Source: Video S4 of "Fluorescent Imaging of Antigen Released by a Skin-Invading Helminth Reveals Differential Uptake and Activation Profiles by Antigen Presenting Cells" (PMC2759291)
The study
The authors label live cercariae (infective larvae) of Schistosoma mansoni with a fluorescent tracer, to follow the larvae and their excretory/secretory (ES) material in mouse skin and in host immune cells.

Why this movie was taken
It is the in vivo imaging part. A labelled cercaria on the pinna (ear) of a C57BL/6 mouse is filmed by time-lapse confocal microscopy over 120 min. One green channel: CFDA-SE, a dye that becomes fluorescent when cleaved by esterases and binds amines on proteins; here it is used to label the contents of the acetabular glands in the larval head. Host cells are not separately labelled. The authors call the brightness of the tail an artefact of the wide pinhole and its closeness to the camera. The parasite was kept in focus by hand, so focus may shift. No clock or scale bar is visible in the first and last frames; the frame interval is not stated, and many frames are repeats.

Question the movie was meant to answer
What do the larva and its labelled material do at the skin over two hours, where and when?

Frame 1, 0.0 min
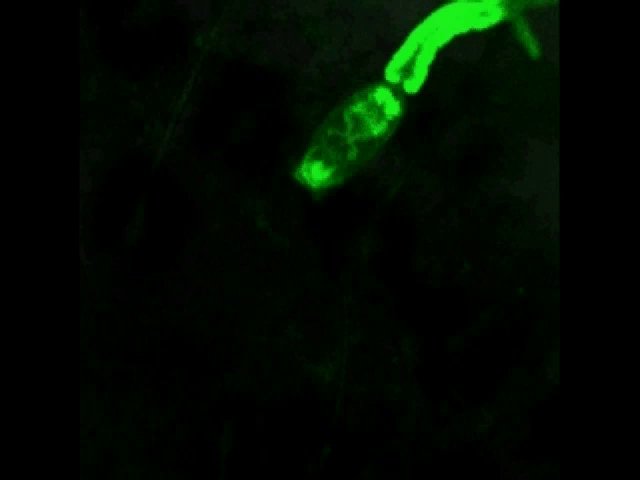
A *Schistosoma mansoni* cercaria lies on mouse ear skin at the start of its attempt to enter a host. This non-feeding larva lives on stored glycogen. A muscular forked tail drives it, and the body carries the unicellular acetabular glands, whose long ducts run forward to open at the oral sucker. From other work, skin lipids trigger the glands to empty mucus and proteases, notably cercarial elastase, which loosen the epidermis and its matrix as the body pushes in and the tail is shed. CFDA-SE, cleaved by esterases and bound to protein amines, should let us follow both larva and secretions, though it can label other protein-rich tissue too.

The larva is still whole in outline: the tail, with a furca visible at its far end, lines up behind the body across a narrow dark junction, so shedding is not evident. Label concentrates at the anterior tip, probably in the oral sucker region and duct endings, and at the rear of the body, with winding tracts between that may be glands and ducts. The tail's glare says little about its dye content. No labelled trail lies on the surrounding skin, so there is no visible sign of substantial secretion yet, and one optical plane cannot show whether the tip has breached the surface.

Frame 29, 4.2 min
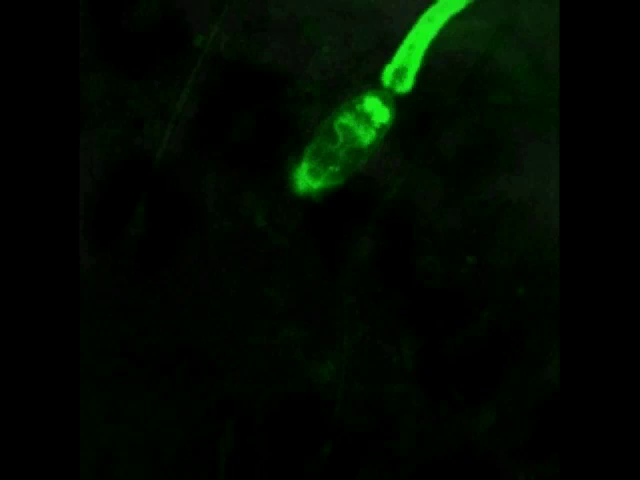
The larva edges forward as a whole while its tail keeps working, as expected of a cercaria trying to drive its body into skin. Tip and rear both gain nearly a tenth of a body length against the skin specks by 3.0 min and then almost hold, so the body moves without shortening. The furca curls by 1.2 min, the tail stem appears as a zigzag by 1.8 min, probably because it beat faster than the laser scanned, and it then straightens and swings to a new angle by 4.2 min. The tail follows the rear of the body throughout, so it is still attached; its thrust or a crawling body wall could supply the push.

From about 1.8 min, the compact label in the head gives way to a broader, blunter cap at the tip, which ends about a fifth dimmer than the first spot. The winding tracts have bunched toward the rear, where the gland label stays bright. The head probably flattened against the skin and spread its contents. A small early release could also dim the tip, as could refocusing or tilt. No label spreads beyond the tip, so neither bulk secretion nor entry is shown.

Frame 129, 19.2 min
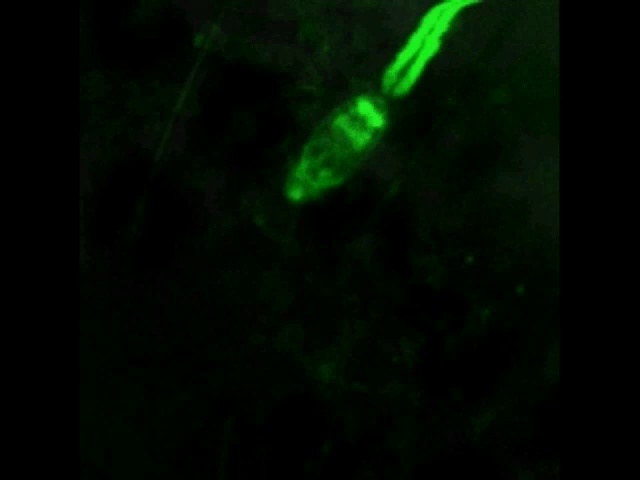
The larva has settled into slow probing: it narrows its front end and edges forward, while the tail keeps beating in bouts. By 11.7 min the blunt anterior cap has become a tapered tip ending in a small bright spot. Relative to fixed specks in the skin, that tip gains less than a tenth of a body length over these 15 min, and the body ends only slightly longer. Circular body-wall muscle probably extends the oral sucker end against the skin. The cap therefore looks more like a changing head shape or focal plane than a growing pool of secretion.

The outer tail zigzags at 6.8 min and repeatedly between about 11 and 17 min, alternating with smooth curves, while its base stays aligned with the body. The larva is thus still spending energy on thrust, and shedding is not evident.

The rear label persists as two bands, while the winding tract between rear and head blurs by 9.2 min. The tip label dims by a further fifth or so, although the label over the whole body hardly changes. Focus, bleaching, redistribution or a small release could explain the tip, and saturation of the rear bands could hide slow loss there. No labelled trail appears, so bulk discharge and entry remain unproven.

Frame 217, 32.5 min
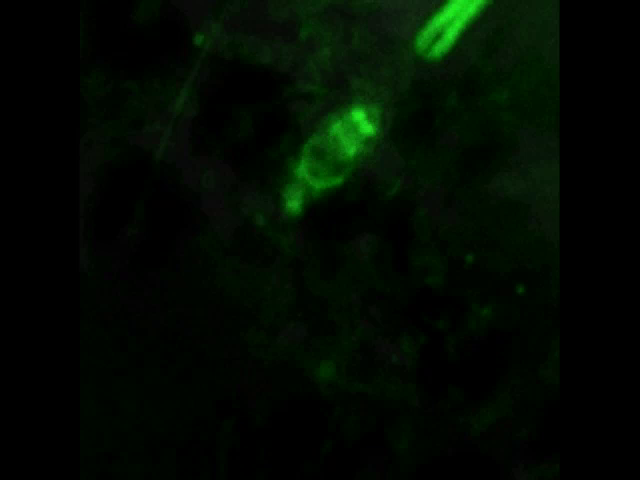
The larva sheds its tail and then pushes its head forward, a step toward becoming a schistosomulum. The tail still abuts the body at 22.2 min, but a gap opens between about 22.5 and 23.1 min and reaches about two-fifths of a body length by 32.5 min. The body's rear barely moves while the gap opens, so the tail comes away from a stationary body. In the study's companion recording another larva's tail is thrashing as it separates, so beating may help to break the junction here too; the tail's later change of angle may be residual beating or drift. In other work, most larvae exposed to skin lipid lose their tails within about an hour [PMC5017621].

Between 30.2 and 32.5 min, the anterior end extends as a narrow knob with a waist behind it, while the body's rear edges forward. Circular muscle probably squeezes the head into a small opening or weakened spot, making entry more plausible, though depth remains unmeasured.

The rear bands dim modestly but persist, and the label over the whole body does not fall. Redistribution or focus therefore explains the dimming better than bulk loss; no labelled trail appears, so gland emptying remains unproven.

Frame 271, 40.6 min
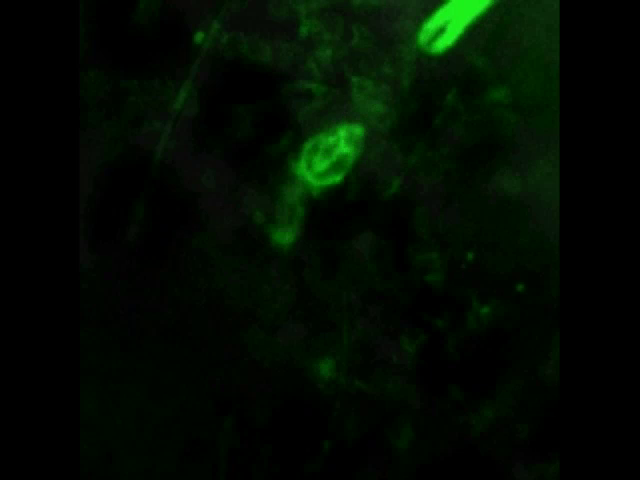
The larva now appears to be threading itself through a tight opening, passing its body forward through a fixed constriction. From about 36.5 min the front end lengthens into a narrow neck, and by 40.6 min its tip has gained roughly a quarter of the earlier body length. The waist hardly moves relative to the skin specks, which points to a tissue pore rather than a travelling muscle wave. The dimmer neck fits a front end beneath tissue, though thinness or focus could also dim it.

The rear follows mainly after 37.9 min, leaving a shorter, rounder hind body. Longitudinal muscle probably pulls it toward the anchored head. The rear bands are replaced by looped tracts, perhaps glands packed together by this shortening; the detached tail stays put.

A faint patch emerges just behind the body. It could be left-behind parasite material, but the skin and tail brighten too, so refocusing may simply reveal it. The general brightening also makes the earlier dimming weak evidence of secretion.

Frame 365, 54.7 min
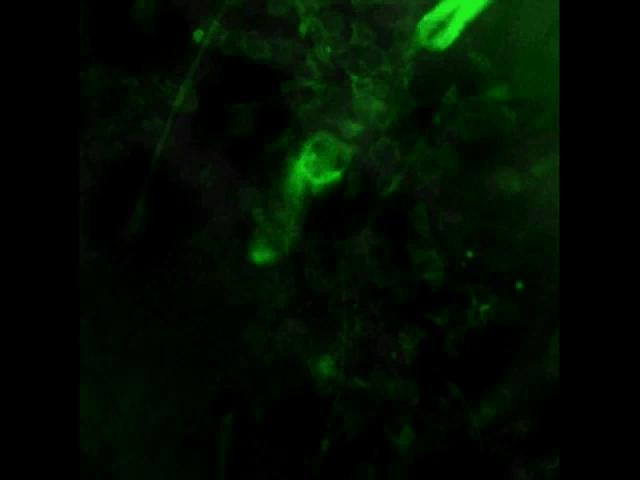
The larva is moving its contents through the constriction into the front, advancing in steps rather than gliding. Its tip pushes ahead until about 45.3 min, nearly stalls until 52.3 min, then advances again, gaining about a fifth of its current length in all. During the stall the neck widens and brightens just beyond the waist while the hind body's looped tracts fade, leaving a hollow-looking ring by 54.7 min. Body-wall muscle probably extends and anchors the head, then squeezes tissue, perhaps glands included, forward through the pore. Refocusing could contribute to the hollow look.

The rear end draws in mainly by 45.3 min, but the ring's bright front edge stays fixed relative to the skin. That edge may be body wall folded against the pore, or label on its rim.

A small faint patch remains where the rear lay, possibly shed parasite material. The larger patch noted earlier now shows angular, cell-like outlines, so it is more likely skin. Entry looks increasingly likely, but depth and gland discharge remain unproven.

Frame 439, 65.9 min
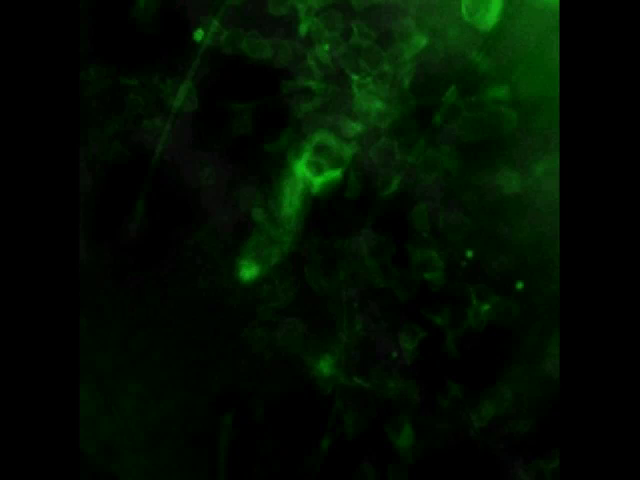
The larva keeps drawing its body forward through the constriction, in small and fairly steady steps. Its tip gains about a third of this interval's advance by 57.7 min, slows until about 60.4 min, then creeps on to 65.9 min, adding about a fifth to the part beyond the waist while the skin specks hold still. The broad cap at the tip condenses into a compact spot, probably as circular muscle narrows the oral sucker end.

Label becomes stronger and more continuous just beyond the waist as the hind ring darkens inside, which fits contents, and probably the hind body itself, being pulled forward. The ring's bright edge also fades after about 60 min although neighbouring skin structures brighten, so part of its glow probably belonged to the larva. A small inner loop near the waist fades and returns, so it may be shifting tissue or focus. Because the ring keeps its outline despite this advance, the larva's true rear cannot be told from it; it may be stretched body wall, labelled residue or host tissue lining the entry hole.

The severed tail swings and drifts away after 58.5 min, confirming that it no longer drives penetration. No labelled trail spreads ahead of the tip, so gland discharge remains unproven.

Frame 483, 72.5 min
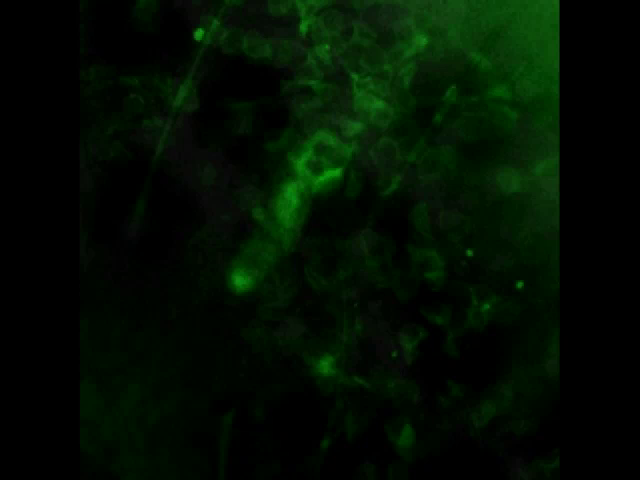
The larva now seems to be drawing its rear out of the entry point, so most of its labelled body lies beyond the waist. Its tip holds still until 68.1 min, edges ahead by 69.2 min and advances most between 70.2 and 72.5 min, adding about a tenth to the part beyond the waist. During that last step the strong link between ring and body fades, and the brightest tract shifts forward, leaving a dim gap. Longitudinal muscle probably pulls the rear up behind an extended, anchored head.

The ring keeps its place and outline while this tract moves away, which weakens the idea that it is anchored body wall. It is more likely residue, or dye taken up by host cells lining the hole, since nearby skin cells show similar outlines. A thin, unlabelled or out-of-focus hind end could still bridge the gap.

The tip dims at 71.4 min and partly recovers, so this is not evidence of discharge, and no labelled trail spreads ahead of it.

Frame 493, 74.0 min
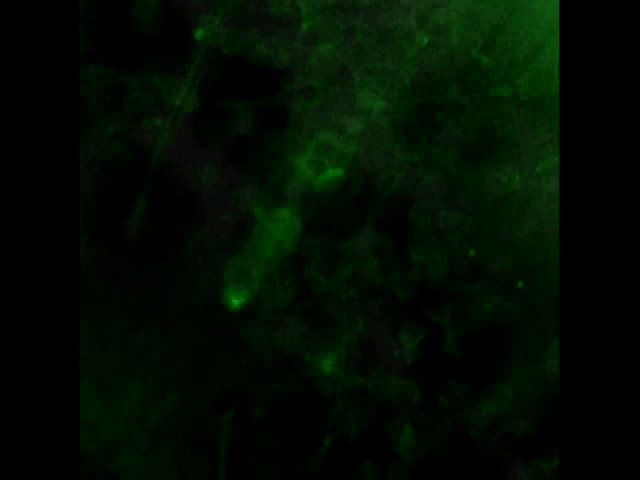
The larva completes one crawling stroke and pulls its rear clear of the ring, so it now moves as a whole instead of only lengthening. Its tip pushes ahead between 73.0 and 73.3 min while the rear still meets the ring, stretching the body by roughly a tenth. By 74.0 min the tip has gained little more, but a blunt rear end has drawn forward, leaving a dim gap of about a fifth of a body length. Circular muscle probably extends the body, then longitudinal muscle shortens it toward the gripped head.

The ring stays put behind this gap, so the earlier reading of it as anchored hind body now looks wrong; residue or labelled host tissue at the entry site fits better.

Skin structures lose roughly two-fifths of their brightness and blur by 74.0 min while the larva's outline stays clear, consistent with refocusing on a larva at another depth. The bridge to the ring fades more than the skin does, so the separation is probably real, but the fading ring and body are poor evidence of secretion. Only a faint stub of label remains near the ring, too weak to call a secretion trail.

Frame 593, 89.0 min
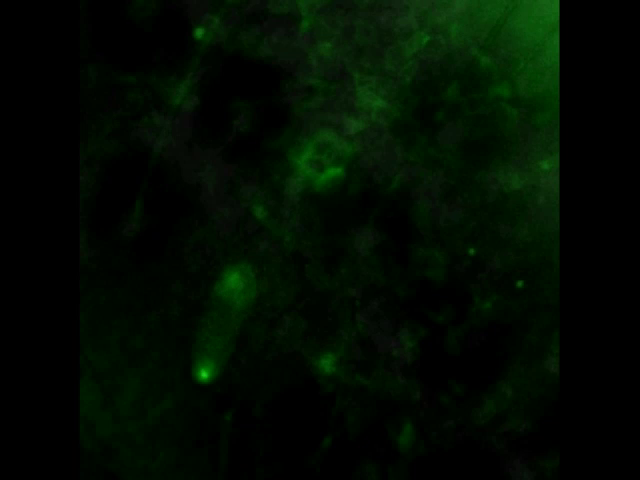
The larva now travels freely, carrying its whole body about two-thirds of a body length forward, mostly in one stroke. Its tip creeps until 78.9 min, then lunges by 81.5 min as the body narrows and the front tapers. The rear lags, then catches up by 84.1 min, leaving a shorter, blunter body. This again fits circular muscle extending the larva and longitudinal muscle pulling it toward a gripped head. Smaller advances follow.

The ring holds its shape although the larva's rear is now about two-thirds of a body length beyond its edge, further support for entry-site residue or labelled host tissue. A spot with a faint strand also stays behind; it formed the projecting corner at the rear in the previous frame. The same spot and strand lay beside the larva from the start of the movie, before the body passed, so they are a skin structure and not residue of the passage.

Label remains in a compact spot at the tip and a broader patch at the rear, perhaps gland bodies. Tip brightness dips during extension and recovers, which does not suggest discharge. Its path fades to near the level of nearby skin, and sideways travel in a usable focal plane suggests movement along a skin layer, though depth is unmeasured.

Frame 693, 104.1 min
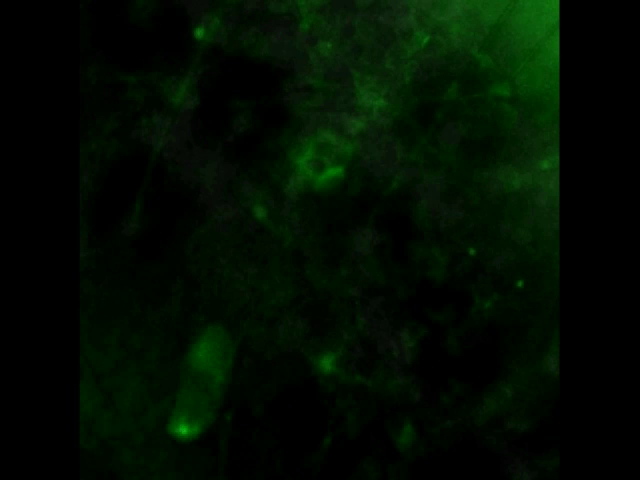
The larva keeps migrating through or along the skin, now with a more even crawl than the earlier lunge. It covers about half a body length in 15 minutes, while the entry-site ring and surrounding skin cells stay put. The tip leads slightly until 94.0 min. The rear then catches up, most strongly between 96.5 and 99.1 min, and the body ends a little shorter. This suggests smaller waves of circular and longitudinal muscle contraction, with slower progress after 101.5 min.

The head steers as it goes: it straightens relative to its earlier path by 96.5 min, then bends aside by 101.5 min, probably probing for an easier route. Its compact tip label dims there, then returns as a broader band across a blunter front, consistent with the oral sucker end contracting or rotating.

The rear patch becomes fainter and more diffuse while skin landmarks change little, so wholesale refocusing is an unlikely cause. Gland rearrangement, larval tilt or some secretion could explain it, but no label trails behind, so discharge remains unproven.

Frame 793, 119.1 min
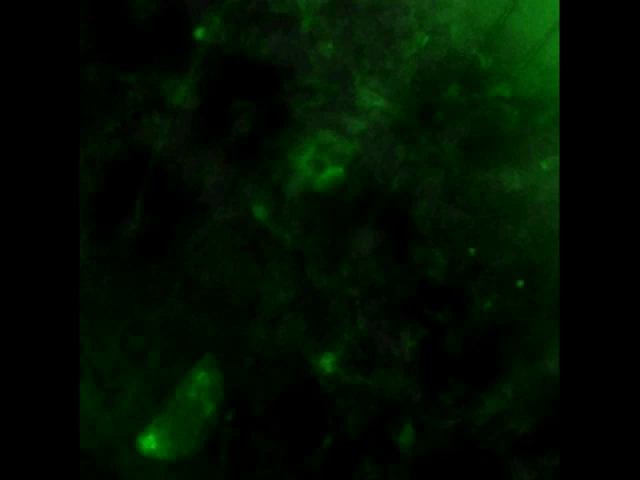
The larva slows and steers, swinging its head onto a new course and bringing the body round behind it. It covers only about a third of a body length, against half in the previous 15 minutes. It edges nearly straight ahead until about 109.0 min, then bends its front end sharply aside from 111.6 to 116.5 min, at times drawing the tip into a small point while the rear creeps forward. Near 117 min the bright label briefly swings to one side of the front and then returns. By 119.1 min the tip has eased back very slightly and the body has straightened, turned roughly 20 degrees. Longitudinal muscle probably shortens one flank while circular muscle narrows the oral sucker end, perhaps to probe tissue resistance.

Winding tracts and spots of label reappear in the rear, so its earlier fading was not lasting loss; shifting contents, body rotation or focus fit better. Label also stays concentrated at the tip and none trails behind. After two hours the larva is still motile and visibly retains label, although partial secretion cannot be excluded. The entry-site ring remains in place, and depth remains unmeasured.

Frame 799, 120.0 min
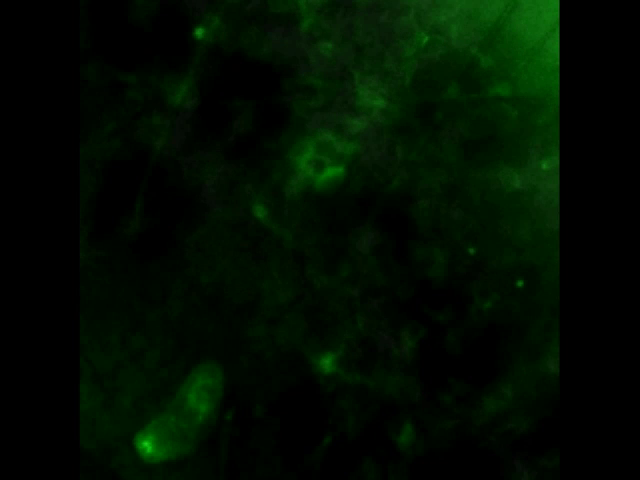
The larva is still alive and crawling as the movie ends. In one small step its pointed rear rounds up and draws in, its tip edges ahead by only a few hundredths of a body length, and a shallow waist forms mid-body. Longitudinal muscle probably hauls the rear forward while circular muscle pinches the middle. The rear spots and tracts regroup into a loop without fading much, as expected if label-bearing tissue, perhaps gland bodies, is being reshaped rather than emptied.

Over two hours the larva shed its tail, squeezed through a constriction and then crawled until its rear lay about two body lengths from the entry-site ring. Its path carries no continuous labelled trail, and label persists at the tip and rear. The fixed ring is the best candidate for ES material left at entry, but without a host-cell label or a depth series it could equally be dye-stained skin. Partial secretion, or secretion too dilute to see, remains possible.

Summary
A *Schistosoma mansoni* cercaria enters skin by muscular force and, as known from other work, by gland proteases that loosen tissue [PMC2467291]. This larva edged forward and probed while its tail beat in bouts (0–20 min). It shed the tail at about 22.5–23 min, so later progress came from the body wall alone. From about 30 min the front narrowed, and by 40.6 min it was threading a constriction that stayed fixed against skin landmarks. The rear and its contents followed in small steps, until the body cleared a stationary ring at 74.0 min. The larva then crawled, probably by alternating circular and longitudinal muscle contraction: it advanced about two-thirds of a body length by 89.0 min and half of one by 104.1 min, then slowed and steered onto a new course by 119.1 min. At 120.0 min it was motile, tailless and nearly two body lengths from the ring, with label still at its tip and in its rear.

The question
The movie answers this partly. It clearly shows the larva's behaviour: tail loss (22.5–23 min), squeezing through a fixed constriction (32.5–72.5 min), release from the ring (74.0 min) and sideways migration (89.0–120.0 min). Entry into skin is strongly suggested, but no depth series confirms it or identifies the layer; in human skin samples, about 90% of invaded larvae were still in the epidermis at 30 and 120 min [PMC2467291]. The fate of the labelled material stays open. The tip spot loses about a third of its brightness in the first 20 min, but label over the whole body hardly changes then and none spreads into the skin. Label remains at the tip and rear, no continuous trail marks the path, and the lasting ring is the best candidate for deposited ES material (65.9, 89.0, 120.0 min). Refocusing, bleaching, saturation and skin fluorescence prevent measuring secretion, and uptake by immune cells cannot be judged.

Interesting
First, the ring keeps its shape for at least 46 min after the larva leaves, and its outline is wider than the neck that emerged from its side. Its edge faded while the larva was drawn out (60–72 min), although nearby skin brightened, so part of its early glow was probably larval. What remains could be a hair-follicle opening or cells lining the entry hole, perhaps coated with ES material. Confidence is moderate that it is host tissue and low on which kind. Z-stacks with a keratinocyte reporter, plus anti-elastase staining, would test this.

Second, tip label persists through two hours of migration despite its early dimming. It may include the head gland or unreleased acetabular contents, rather than material spent at entry. Persistence is clear; its source is uncertain. Gland-specific antibodies in larvae fixed at successive times could identify it.

Third, the skin itself fluoresces from the start. A stationary branched spot, and the spot with a strand that the larva passed, are faintly visible in the first frame; they and the cell-like outlines brighten later. Their presence before the larva reaches them argues against dye left by its passage, so skin autofluorescence or background staining, made clearer by refocusing, is more likely. Unlabelled larvae and baseline stacks would confirm this; CD11c-reporter mice would show whether any cells later take up dye.

